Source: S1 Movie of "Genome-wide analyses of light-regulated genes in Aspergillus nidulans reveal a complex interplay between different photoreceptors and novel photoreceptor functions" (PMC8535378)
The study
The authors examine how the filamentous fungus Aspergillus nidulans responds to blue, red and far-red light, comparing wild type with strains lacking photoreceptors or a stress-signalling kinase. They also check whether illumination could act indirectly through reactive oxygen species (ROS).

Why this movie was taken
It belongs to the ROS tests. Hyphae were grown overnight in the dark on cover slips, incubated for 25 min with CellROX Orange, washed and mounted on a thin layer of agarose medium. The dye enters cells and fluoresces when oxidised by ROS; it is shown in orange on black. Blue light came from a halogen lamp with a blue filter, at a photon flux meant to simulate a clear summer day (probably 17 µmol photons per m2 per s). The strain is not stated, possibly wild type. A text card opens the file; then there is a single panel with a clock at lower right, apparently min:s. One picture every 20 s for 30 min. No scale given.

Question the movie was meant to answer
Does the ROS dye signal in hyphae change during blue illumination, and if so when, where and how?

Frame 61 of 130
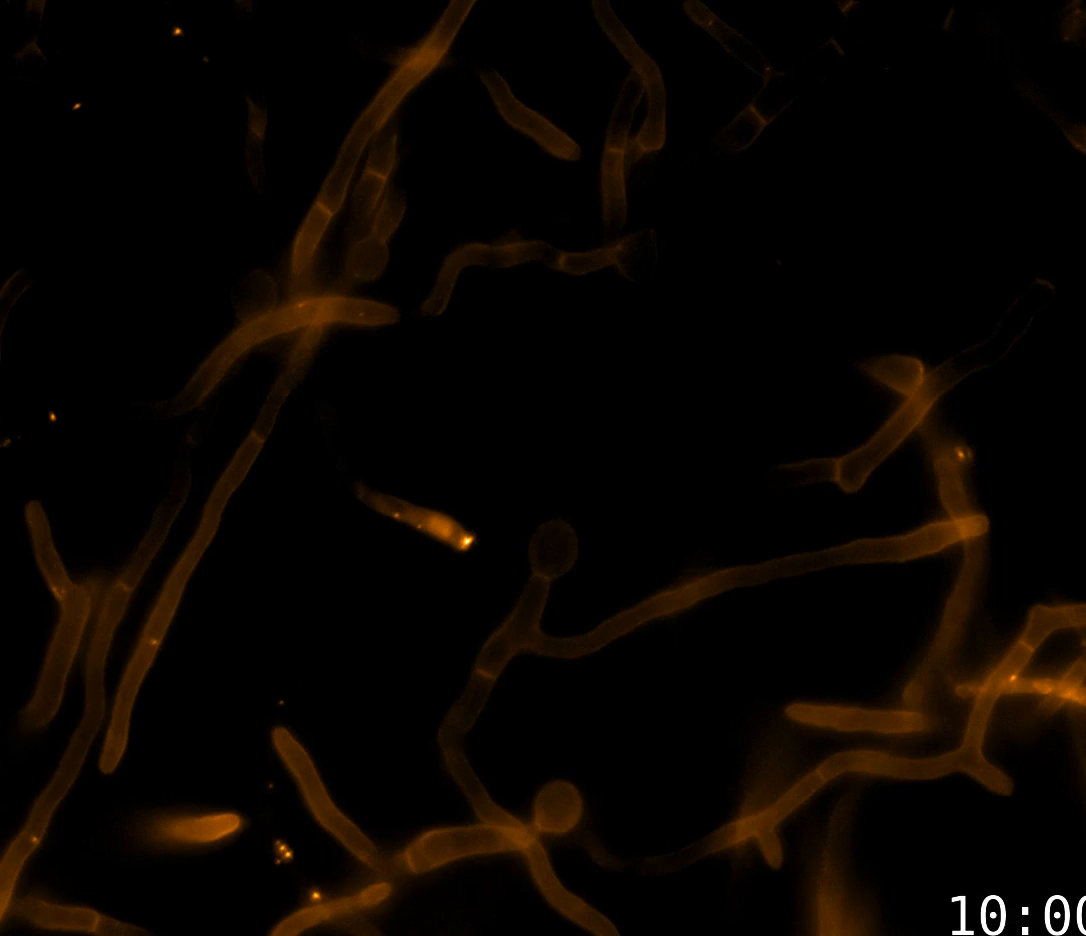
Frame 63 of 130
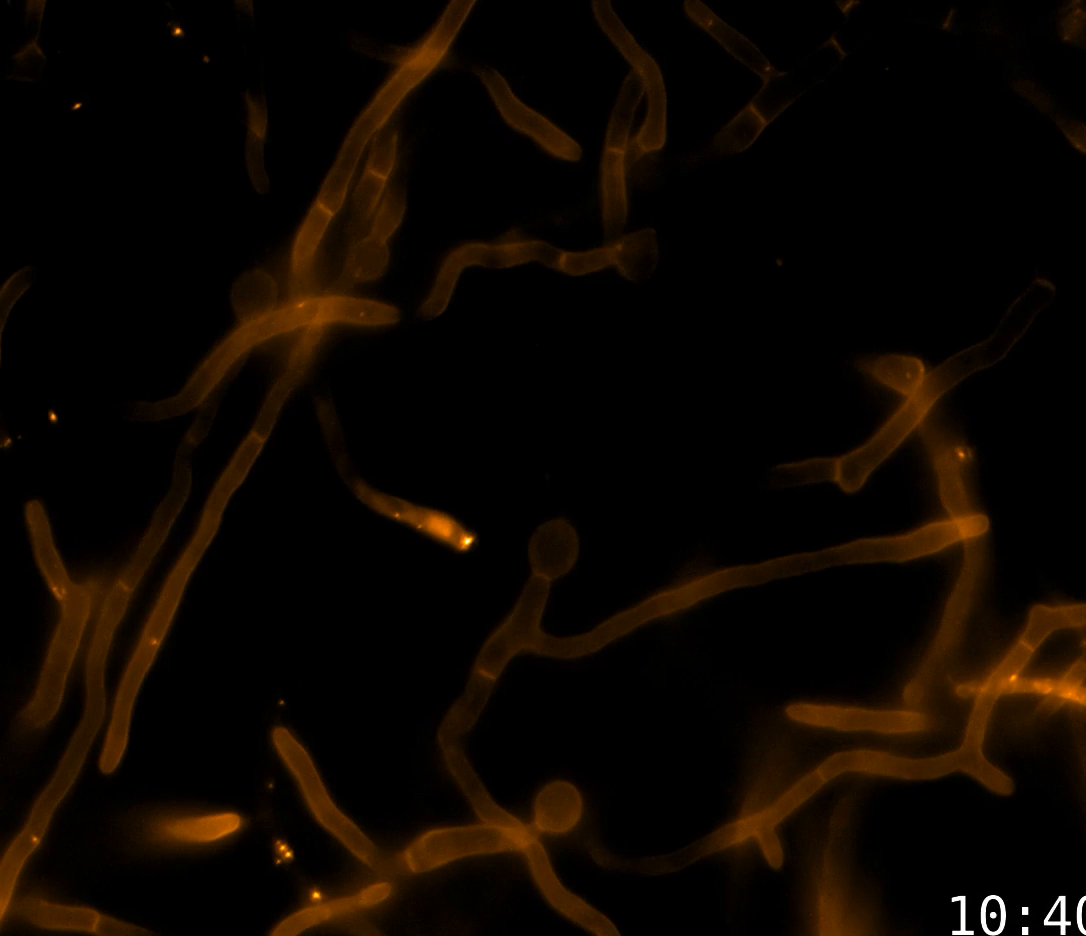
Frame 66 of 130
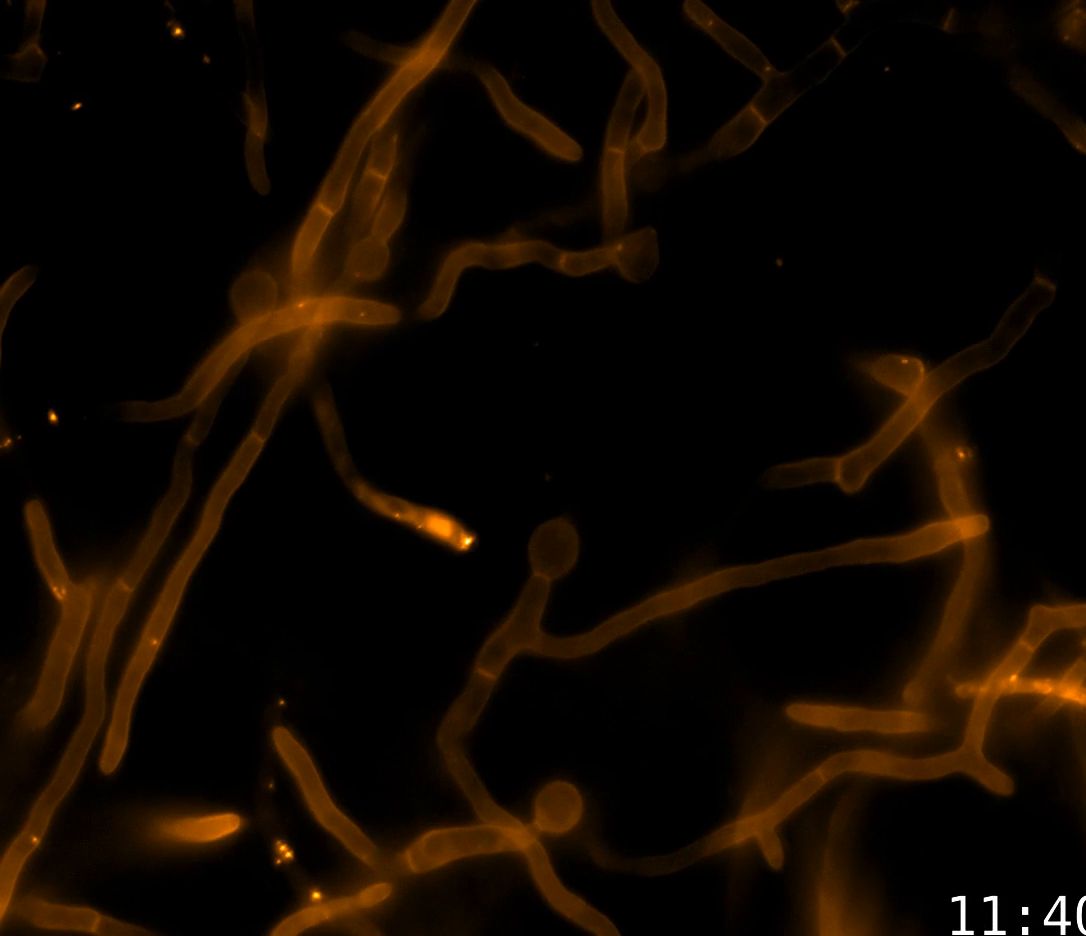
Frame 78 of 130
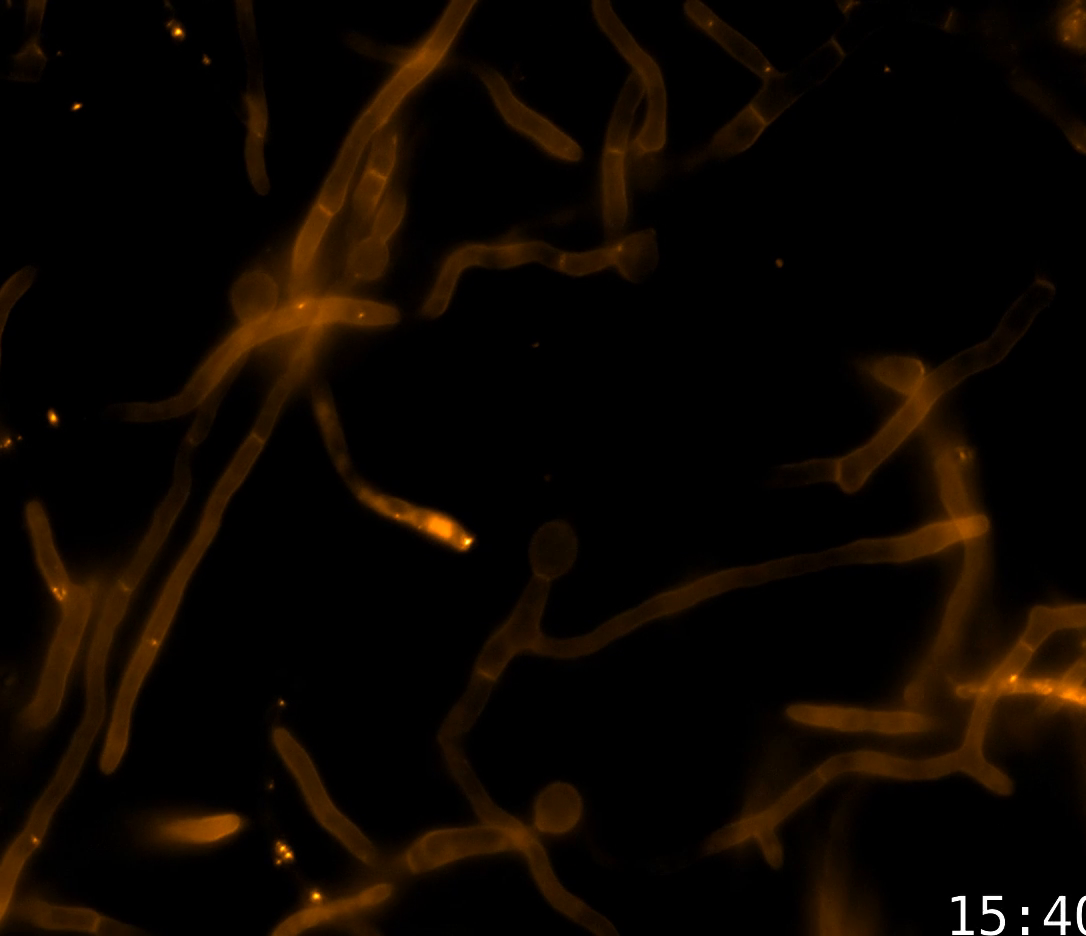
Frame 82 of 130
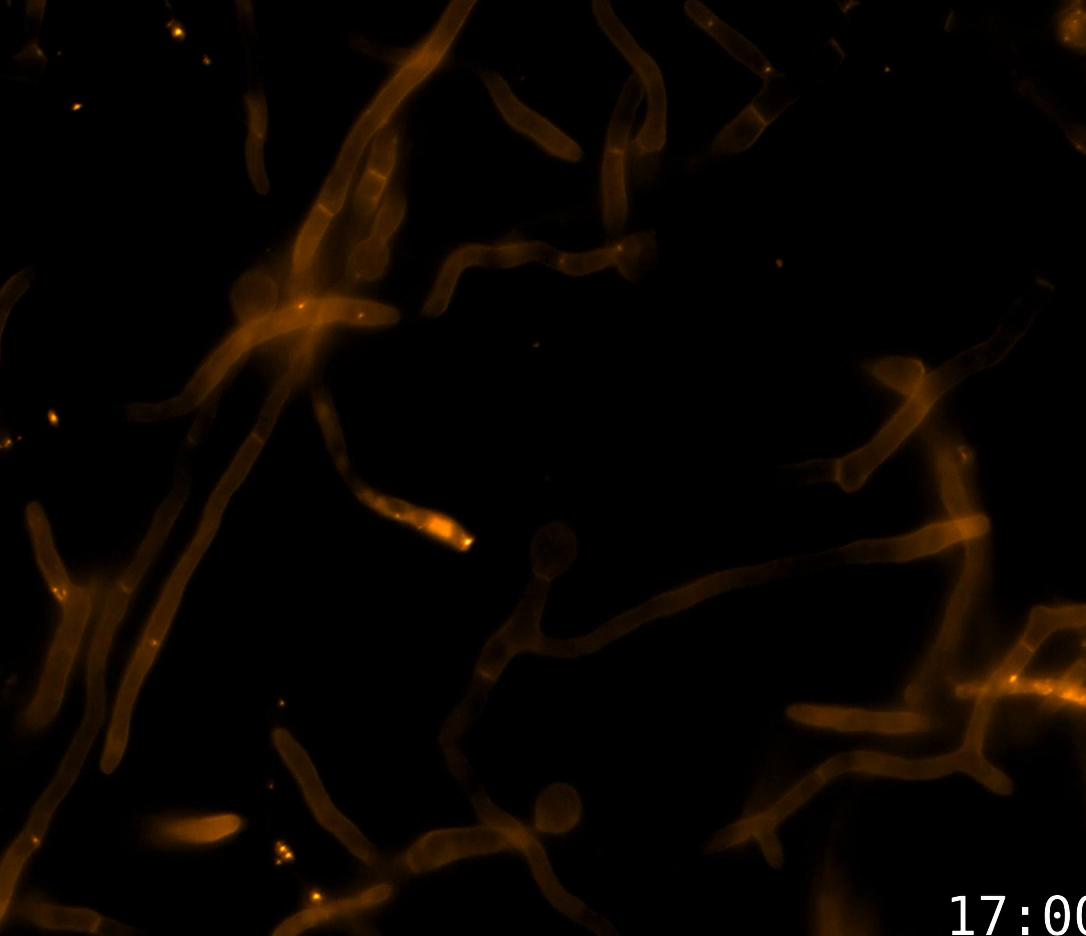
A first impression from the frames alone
Two fixed spots outlast the cytoplasm and may keep gaining dye signal while it falls. Seen: both spots are faint at 10:00-10:40, clear by 14:20, most distinct at 17:20-20:20 when the tube around them is already fading, and still present at 25:40. They stay in the same place. By eye they look at least as bright at 17:20-19:20 as near the cytoplasmic peak, but the tube background is falling, so an absolute rise is not established. Inference: if they rise while the cytoplasm falls, uniform bleaching or a weaker lamp cannot explain both. Dye could be moving into a fixed compartment, or local oxidation could be continuing there. Vacuolar or peroxisomal sequestration, Woronin bodies, wall deposits and attached debris are all possible. Mitochondria and peroxisomes normally move, so the immobility is itself informative.

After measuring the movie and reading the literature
Two fixed spots outlast fading fungal dye signal
In one fungal filament, two stationary specks keep their oxidation-dye glow while the filament around them fades, but whether they truly gain signal is not secure, and at least one speck outside the glowing filaments behaves much the same way.

What cannot be tested comes first. There is no second movie, z-stack, organelle marker, dye-free control or raw file, so identity, position inside the tube and mechanism are untested. The test for a true late gain came out weak: about 80% of spot B's increase from 13:00 to 23:20 arrives in two abrupt steps, near frames 70-74 and 87-90. The first is shared by three other spots, as video compression would produce.

What is seen: under blue light the CellROX Orange signal of hyphae peaks near 13:40 and then fades to the black display floor. In one short hypha over the germination clump, two of two named spots do not fade with it. From frame 74 to 104 their ring-subtracted signal is flat (A, 62 to 61) or slightly higher (B, 45 to 63, including one step), while the tube around them loses 3-5 grey levels per frame. Between steps B drifts up by only 0.3-0.4 per frame. Smooth positions in hyphae show no such excess. A declines after about 29:00; B stays visible to the end. Both move only with the shared sample drift.

A single lamp or bleaching factor does not easily give this, so local retention of dye is the best reading, with late gain possible in B alone. It is not a rule for hyphal puncta. Of 25 unsaturated hyphal peaks found late, 4 rise, 3 are flat and 18 fall; found at the cytoplasm peak, 4 of 153 rise, many of those peaks being wall or septum texture. B is the only sizeable riser. Nor is it clearly a property of living cytoplasm: 1 of 4 unsaturated specks outside fluorescent hyphae also comes on late and persists, although it overlies a thread in bright field. Stationary Woronin bodies and peroxisomes exist in this species, so immobility does not separate organelle from deposit. Dequenching of concentrated dye is open, and axial drift is not excluded: one edge sharpens late.

The nearest paper opened reports hyphal vacuoles enriched in another ROS dye in another fungus. What remains new is small: two spots outlasting the cytoplasm in one movie. The source paper's passages give whole-hypha intensity only. Fig 2C appears to show this same field as deltafphA, so nothing here should be carried to wild type.

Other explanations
1. Attached debris or wall deposit (a subset of the retaining-body class), about 35%, not excluded. For: x536,y346 has similar kinetics; no clear bright-field body at A or B. Against: 3 of 4 unsaturated outside specks fall; B is central in the tube projection. x536 lies over a thread in bright field, so it may be on an unstained hypha.
2. Video compression causing B's apparent rise, about 45% for most of it. For: about 80% of the gain sits in two steps, one shared by three other spots; x536 is grey rather than orange at f66, which looks like stale colour blocks. Against: small positive drift between steps; compression does not explain persistence in both spots.
3. Self-quenched dye brightening as it bleaches, about 10%. Untested.
4. Focus drift, about 10%. For: common lateral drift; edge sharpness below B rises late (0.107 at f82 to 0.226 at f94), though floor clipping can do this. Against: B's width did not shrink from f73 to f103 (1.8 to 2.0 px).
5. Woronin body or stationary peroxisome, about 10%. Stationary ones exist in this species; no septum identified beside the spots, no marker.
6. Uniform fading alone, about 5%: disfavoured by the flat or rising spots over a falling ring in 2 of 2.

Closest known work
Nearest: PMC12483630 (opened): in Leucoagaricus hyphae the ROS dye DCFDA is higher in vacuoles than cytosol. Same: a ROS-dye signal is compartmentalised in hyphae. Differs: other fungus and dye, no light time course, identified large vacuoles. Left as new: only that two fixed spots of CellROX Orange outlast cytoplasmic signal under blue light in one A. nidulans hypha.
PMC9882315 (opened): A. nidulans Woronin bodies and peroxisomes include stationary ones, so immobility does not exclude them; no ROS dye.
PMC10927726 (opened): CellROX Deep Red and Green mark different sperm compartments; not fungal.
PMC9357077 (keyword passages): ROS in A. fumigatus after antifungals; no CellROX or puncta passage found.
Search only: PMC3004950, PMC9637149.

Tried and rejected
Smooth 1.8-fold rise of B, claimed in my first draft: withdrawn, since about 80% of the f70-f101 gain is in two abrupt steps. All hyphal puncta persist: rejected, 18 of 25 late-detected and 148 of 153 peak-detected fall. My earlier count (5 of 34 rising) used late detection only and included a faint 3->5 peak. All debris falls: rejected, 1 of 4 outside specks does not. Random noise: disfavoured by null positions. Global cytoplasm as sole reference: imperfect, since lower-right regions peak at f66-67 and upper-left at f73. Bright-field identity: no clear counterpart; a gain-4 bright-field crop was blown out and useless. Direct inspection of the video stream: not possible, only PNG frames are present.

